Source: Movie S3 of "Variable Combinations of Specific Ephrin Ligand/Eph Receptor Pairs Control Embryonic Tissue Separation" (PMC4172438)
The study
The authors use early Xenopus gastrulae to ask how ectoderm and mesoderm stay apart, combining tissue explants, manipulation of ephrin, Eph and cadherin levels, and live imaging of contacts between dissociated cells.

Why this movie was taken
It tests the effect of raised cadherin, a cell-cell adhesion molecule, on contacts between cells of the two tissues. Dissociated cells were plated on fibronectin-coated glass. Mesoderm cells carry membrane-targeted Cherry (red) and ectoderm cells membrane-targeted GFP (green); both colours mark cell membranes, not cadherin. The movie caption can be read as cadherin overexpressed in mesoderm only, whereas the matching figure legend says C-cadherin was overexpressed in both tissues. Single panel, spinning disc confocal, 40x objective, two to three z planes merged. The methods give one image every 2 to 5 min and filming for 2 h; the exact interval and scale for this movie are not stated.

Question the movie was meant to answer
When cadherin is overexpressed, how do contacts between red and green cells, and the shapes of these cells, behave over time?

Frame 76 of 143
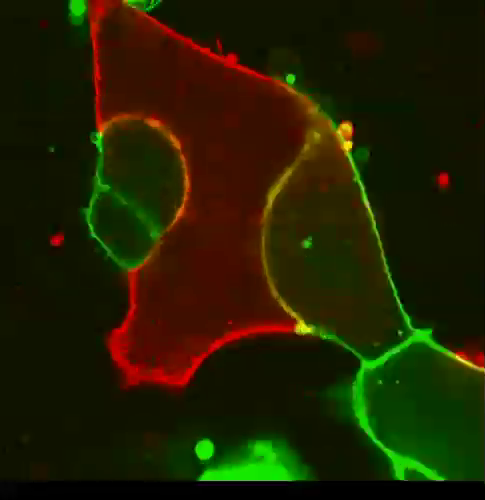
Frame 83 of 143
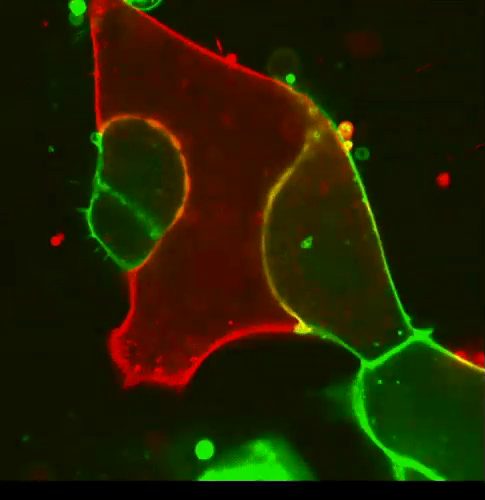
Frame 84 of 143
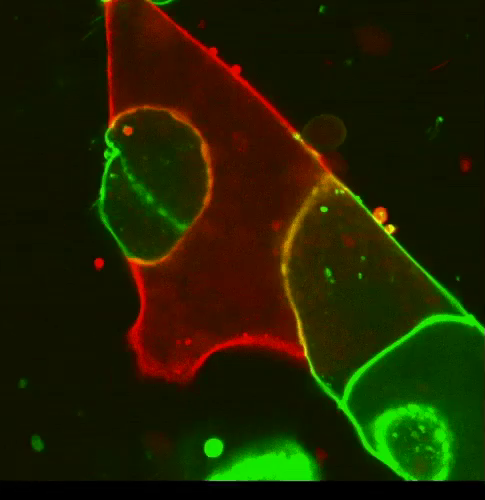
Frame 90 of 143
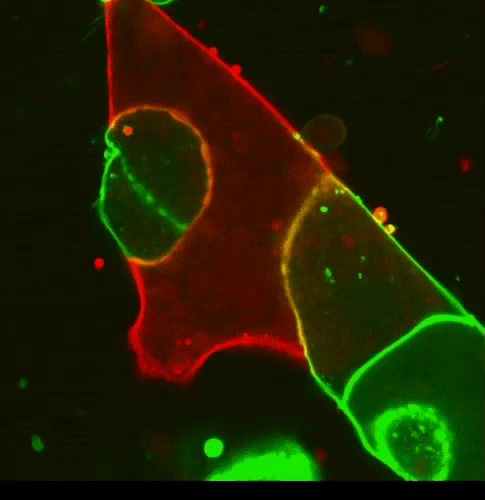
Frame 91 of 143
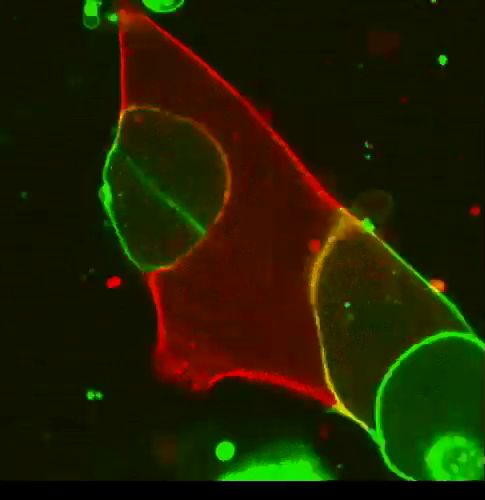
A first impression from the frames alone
The three-cell corner switches from a barely deflected cross-tissue curve to a sharp Y, implying a changed tension ratio. Seen: through most images (76-134) the cross-tissue contact is a smooth curve hardly bent inward where the partition meets it, while the partition is often curved or wavy. At 136-143 the partition is straight and the contact kinks into the pair. Inference from tension balance: the like-cell partition first carried little tension relative to the cross-tissue contact, then relatively more, either through a tenser partition or a relaxed cross-tissue contact. A relaxed contact would suit a suppressed repulsion programme, but slack or projection geometry could contribute.

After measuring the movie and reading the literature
A three-cell corner sharpens in one image
At one corner where two frog ectoderm cells meet one mesoderm cell, the border between the tissues looked nearly smooth in eight images and kinked into a Y in the ninth and last; why it did so, and whether it lasted, cannot be told from this movie.

What cannot be tested comes first: this is one corner, the Y is in one exposure, no later image exists, and there are no single-plane stacks, ablation or myosin data.

When two ectoderm cells share a partition ending on a mesoderm cell, the corner is a small force gauge: a tense partition dents the mesoderm contact, a slack one leaves it smooth. The first reader saw this corner go from smooth to Y. That is correct. The mesoderm-side angle is 178-191 degrees in 8 of 8 earlier exposures and 132±2 in the last. The same tracing finds Y corners among ectoderm cells in Movie S1. But frames 136-143 are one held image. The partition was also straight at frame 95, with no dent.

In the last exposure the pair is 38% larger in section, more elongated and less wrapped by mesoderm. My preferred reading, at 45%, is a real local rearrangement of this corner with a raised partition-to-contact tension ratio. The jump is seen; the ratio is inferred, assuming vertical contacts and near balance; the cause and the contact that changed are untested. Against a simple cause, neither area, wrapping nor elongation tracked the angle across the eight earlier exposures, and the corner was flat when wrapping was lower than at the end.

Tilt or depth is the main rival (35%): the final contact is broad in projection and a red thread vanishes and returns between exposures. Against it, frame 125 was as broad with a flat corner, and a round vesicle keeps its size at the end. A maturing sister contact is possible, since the pair appears to come from a division, but no gradual trend is seen.

A suppressed-repulsion programme is not supported. The one other such corner on this mesoderm cell opened from 134-149 to 168-173 degrees while the first sharpened; it abuts a saturated cell, so this too is weak.

The source paper counts detachments and separation and notes mesoderm surrounding ectoderm; Fig 5C stops before the Y and neither Fig 5 nor Fig S5 shows angles. Two Fig 5C panels appear in the opposite order to the movie. The nearest paper, PMC5537356, already reports angles peaking near 180 with a minor peak near 120 degrees, read as tension states. What remains new is one live corner seen in both states. Stacks at short intervals over several pairs, with ablation of both contacts, would decide it.

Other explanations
(1) Tilt, depth or projection, about 35%. For: red contact FWHM 7.0-7.5 px in the last image against 4-5.5 in seven of eight others; fuzzy outer rim; a red thread at 106-113 is mostly missing at 114-128 and back at 129-134, so sampled depth may vary. Against: frame 125 is as broad (7.5-8.5 px) with a flat corner; a round vesicle keeps radius 19-20 px at 117, 132 and 140 (22 at 125, weaker fit; an earlier fit at 132 failed), against a large plane shift. (2) Maturing contact between new sisters, about 10%. For: apparent division just before. Against: no gradual trend over eight exposures. (3) Mesoderm-wide loss of cross-tissue tension through suppressed repulsion, about 5%. Against: second corner opens (134-149 to 168-173 traced) while the first sharpens. Caveat: n = 1, saturated neighbour, newly formed contact, and that corner has itself moved along the cell. (4) Unexplained or mixed, about 5%. A frame-handling artefact does not make the angle, but does turn one observation into eight frames.

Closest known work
Nearest, PMC5537356 (opened): frog ectoderm and mesoderm, corner angles used to infer tension, cross-tissue tension about twice like-like tension, angles along the boundary with a major peak near 180 and a minor peak near 120 degrees, the latter read as transient low-tension reattachment. Same: flat and Y as two states and the tension reading. Left as new: only that one corner was seen in both states in consecutive live images, in plated cadherin-raised cells. PMC3046958 (opened): attachment/detachment cycles at the boundary; no corner angles in the passages read. PMC4172438: source paper, opened. PMC5361196 (not opened, abstract opening only): tension on cadherin similar in dividing and non-dividing frog epithelial cells.

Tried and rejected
Sustained change over 136-143: one held exposure. Unwrapping as the driver, my earlier preference: dropped, since less wrapping at frames 80, 95 and 102 went with a flat corner. Area and elongation as general predictors: no correlation over the earlier eight. Straight partition as cause: frame 95 was straight and flat. Mesoderm retraction: red area 50.0k to 45.6k px, within earlier range. Mesoderm-wide relaxation: opposite at the second corner. My first hand value for that corner (125-127) was too sharp; tracing gives 134-149, so the opposite shift is about 20-35 degrees, not 40. Trace failures at frames 80 and 87 were dropped or re-seeded. Other-movie controls: no matching corner.

